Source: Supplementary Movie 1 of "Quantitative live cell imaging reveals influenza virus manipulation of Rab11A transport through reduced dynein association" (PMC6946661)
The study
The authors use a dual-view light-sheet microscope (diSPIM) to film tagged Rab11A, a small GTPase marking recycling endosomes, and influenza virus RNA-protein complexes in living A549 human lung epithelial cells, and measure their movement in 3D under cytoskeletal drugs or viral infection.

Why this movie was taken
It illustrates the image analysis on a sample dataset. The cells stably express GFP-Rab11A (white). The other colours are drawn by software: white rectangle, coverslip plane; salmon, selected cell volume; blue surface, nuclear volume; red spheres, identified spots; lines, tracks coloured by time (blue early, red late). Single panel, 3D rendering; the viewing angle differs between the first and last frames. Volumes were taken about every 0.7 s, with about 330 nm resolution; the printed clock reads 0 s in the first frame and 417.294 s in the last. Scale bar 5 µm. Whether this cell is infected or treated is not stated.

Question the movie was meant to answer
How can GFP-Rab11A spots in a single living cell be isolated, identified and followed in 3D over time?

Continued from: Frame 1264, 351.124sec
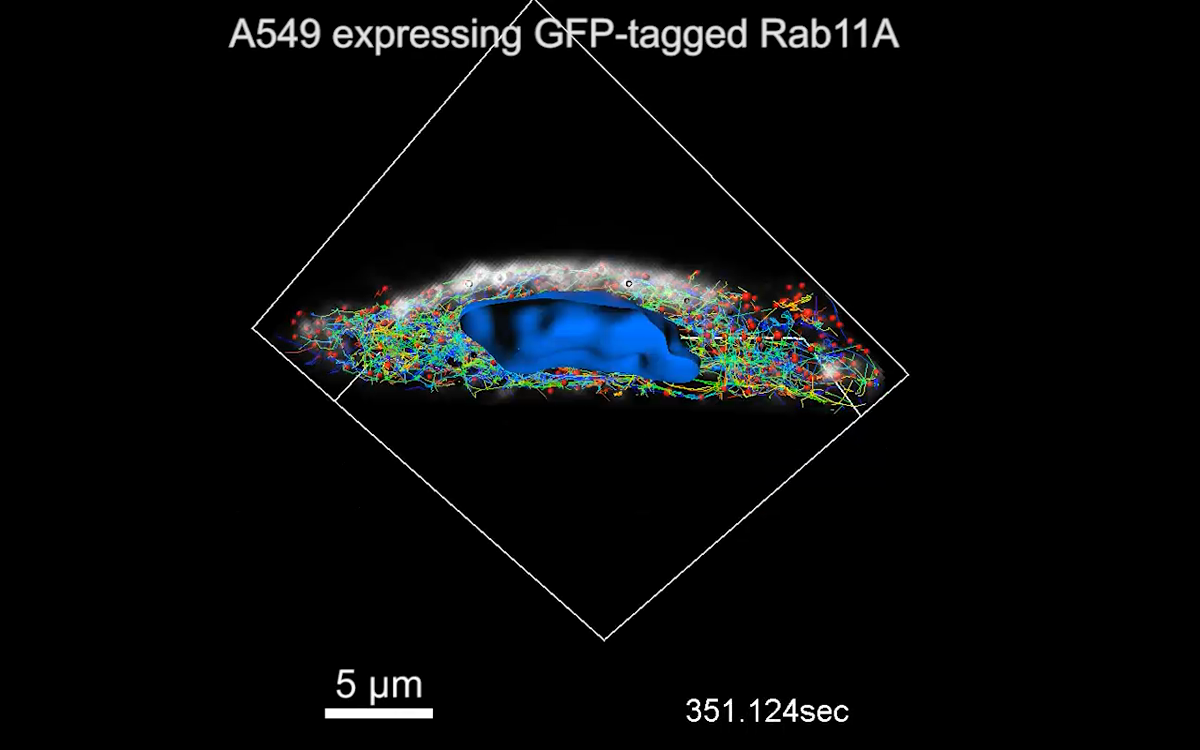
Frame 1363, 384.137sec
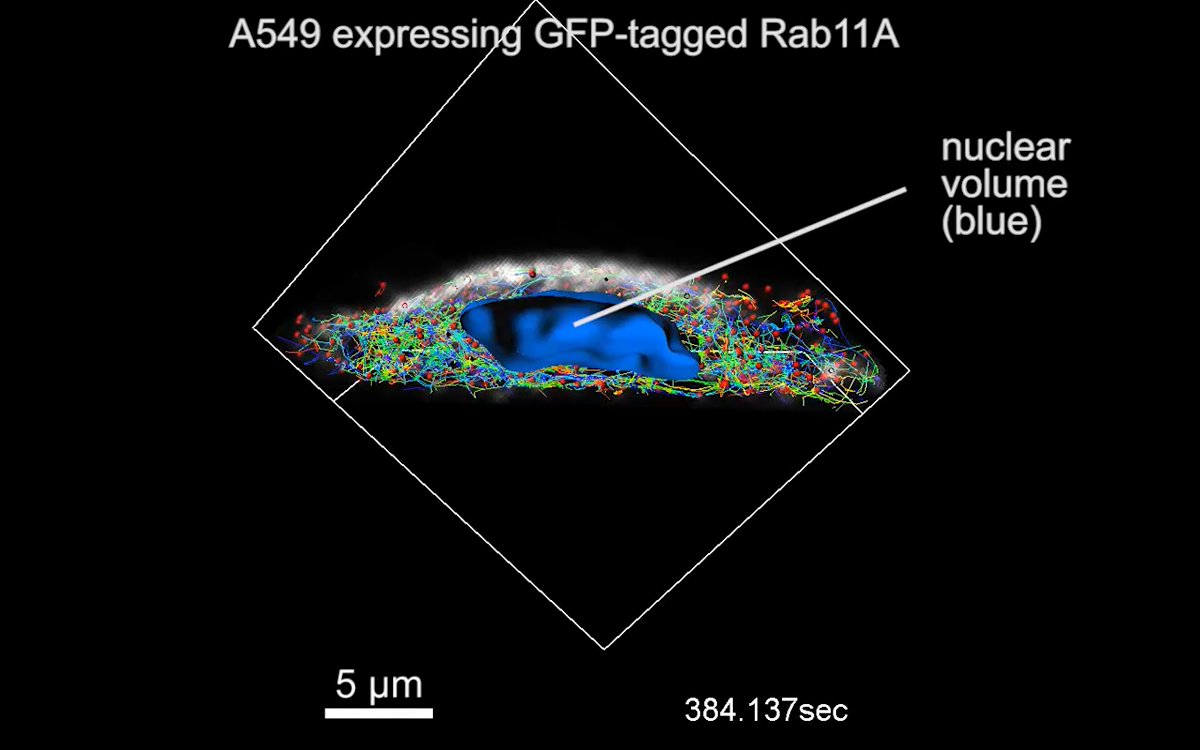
The cell's Rab11A carriers keep rearranging around a nucleus and a cap that hold their places, the mixed behaviour inferred earlier. The view now tilts only slightly over 33 s, so most spot changes, seen even across gaps of 5 to 6 s, probably come from endosomes moving or from peaks crossing the detection threshold. In contrast, a bright Rab11A body in the tapered end of the cytoplasm, beyond the nuclear lobe, stays within about a micrometre, as a tethered or clustered endosome would. It looks fainter at the end, but the slight tilt could cause that.

The GFP-Rab11A cap still follows the top of the nucleus, independent evidence that the cell has not shifted much. The labelled nuclear outline keeps every contour, but it may be one surface reused over time, so it cannot rule out small nuclear movements. A few spots along the upper cell edges have few or no visible paths beside them; those carriers may be short-lived detections or have tracks too short to show.

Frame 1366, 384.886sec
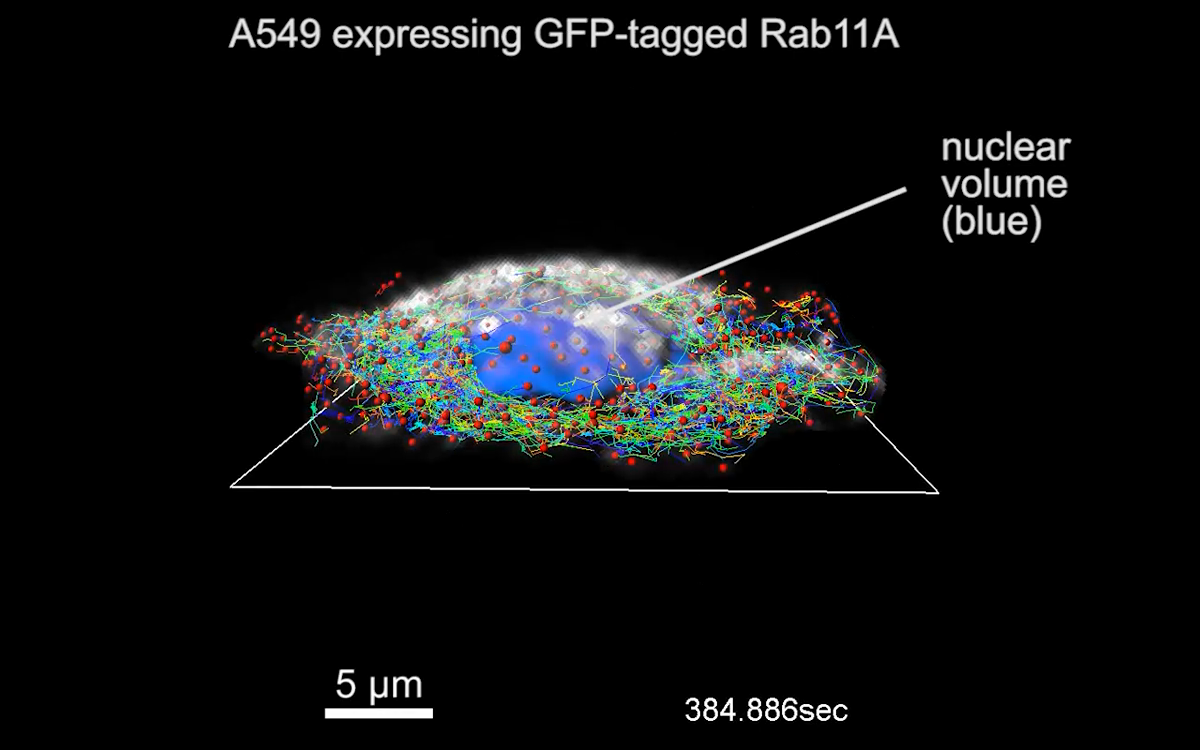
The cell's Rab11A carriers sit as a sparse population over the top and flank of the nucleus, above the crowded network around its base. Less than a second has passed, so the sudden change is the removal of the digital cut and a new viewpoint, not nuclear or cell movement. The restored near side covers the gap beneath the nucleus with a thick skirt of paths.

About twenty spots dot the nuclear flank with few long paths, and several sit at the centres of bright Rab11A bodies. Detection therefore works in at least part of the cap, so the shortage of visible paths there more likely reflects confined carriers, short or unlinked tracks, or veiling. A few long paths still cross it, so some carriers there do travel.

The bright strip running from beside the nucleus toward the cell edge, seen at 350 s, is visible again, probably a lasting group of clustered endosomes. The body I followed in the tapered end may have been part of it exposed by the cut.

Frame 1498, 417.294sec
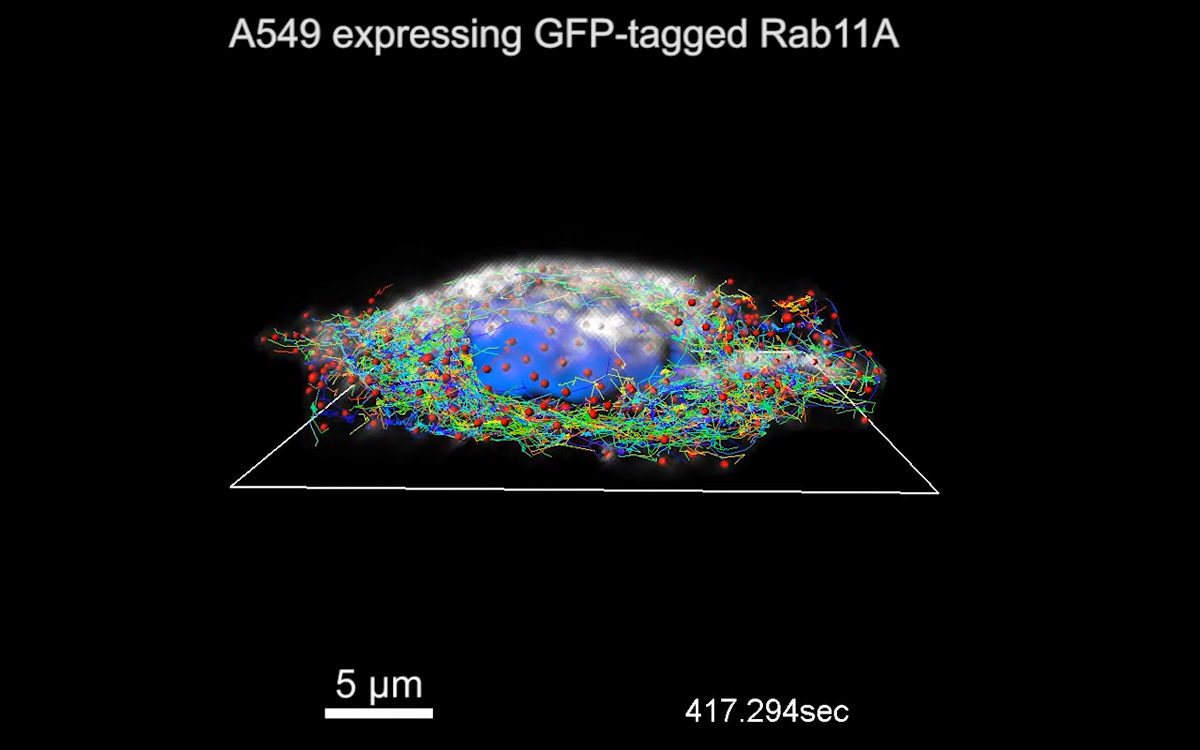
The cell ends the recording with its Rab11A carriers still moving around a stable nucleus and cap, and some bodies hold their places throughout. The viewpoint is fixed for these 32 s, so tilt no longer confuses the reading. Over the nuclear flank and across the basal skirt, about a third of the spots are found within 0.3 µm after 6 s, beyond chance, and only about a fifth after 30 s, whereas the dome's outline barely changes. Lost detections probably add to the turnover.

A bright cluster on the upper nuclear flank stays throughout. A bright body at the other end of the nucleus also keeps its place to the end, but its signal varies: it weakens from about 401 to 407 s, partly recovers by 413 s, then dims again. General bleaching would not single it out or let it recover. A tethered endosome or cluster that loses and regains Rab11A vesicles might look like this, though small movements in depth could too.

The strip toward the cell edge persists with varying brightness, as a cluster exchanging vesicles might, though noise could contribute. The unchanged paths confirm that they summarise the recording; they cannot show which motors or filaments carried these endosomes.

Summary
Rab11A marks endosomes that return membrane and receptors to the cell surface, in other cells moved by myosin V, dynein and kinesins. In this A549 cell they fill cytoplasm wrapped around the nucleus. From 0 to 83 s, about half of the puncta could be re-found in place after 6 s and about 30% after 23 s, while the cell barely moved and one bright body drifted by no more than about 0.3 µm in 24 s, suggesting mixed mobile and confined carriers. Several hundred candidate spots were marked by 132 s. The tracks, shown from 133 s, summarise the recording and mix compact knots with straighter stretches. Tilted and edge-on views (184–206 s, 325 s) showed a dome 6 to 7 µm high, with a bright Rab11A cap over the nucleus and most visible paths around and below it. Views from beneath (239–315 s) and a digital cut (351 s) placed paths in a thin layer under the nucleus. At a fixed viewpoint (385–417 s), spots kept rearranging around a steady dome, while bright bodies over the nucleus held their places, one of them dimming and partly recovering.

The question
The movie answers this clearly as a workflow, but only partly as proof of accuracy. One cell is enclosed in a surface (35.6 s), signal outside it is removed (59.1 s), a nuclear surface is modelled (83.8 s), local GFP peaks are marked as spots (by 131.9 s), and spots are linked into tracks (132.8 s), then exported (184.0 s). The nuclear volume is also described as cropped, so the empty nucleus follows from the method. The rotations and the cut at 351.1 s show why 3D matters: paths beneath the nucleus are hidden from above. Not shown are single-vesicle linking step by step, error rates, or speeds. Where fast carriers travel about one neighbour spacing per volume, and in the bright cap, some links may be wrong or missing.

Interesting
First, the bright cap over the nucleus holds spots but few visible long paths (184–206 s, 385–417 s). The study's vehicle-treated control cells have a similar cap seen edge-on, whereas in its nocodazole movie the signal lies near the base, so placing Rab11A at the top probably needs microtubules. Whether carriers in the cap are tethered, or bright signal hides or breaks their tracks, is open. Photobleaching recovery, or sparse photoactivation of tagged Rab11A, would measure mobility without crowding.

Second, several micrometre-long paths run beneath the nucleus, some converging like a fan (268 s) in a gap of 0.5 to 1 µm (351 s). Carriers may reuse microtubules there. I am fairly sure of the location, unsure of the filament. The study describes highly diminished Rab11A movement after nocodazole but robust movement after latrunculin A, which favours microtubules for transport overall. Imaging labelled microtubules and actin together with Rab11A in this basal layer would show whether that holds beneath the nucleus.

Third, a bright body by the nucleus stayed in place for the last 32 s while dimming, partly recovering and dimming again. It may be a tethered endosome exchanging vesicles, but movement in depth is possible; confidence is low. Another movie of this study is described as showing large stalled Rab11A bodies that gain and shed smaller vesicles before dissipating. Measuring the lifetime and brightness of many such bodies in the raw volumes, with and without myosin V or dynein inhibition, would help.

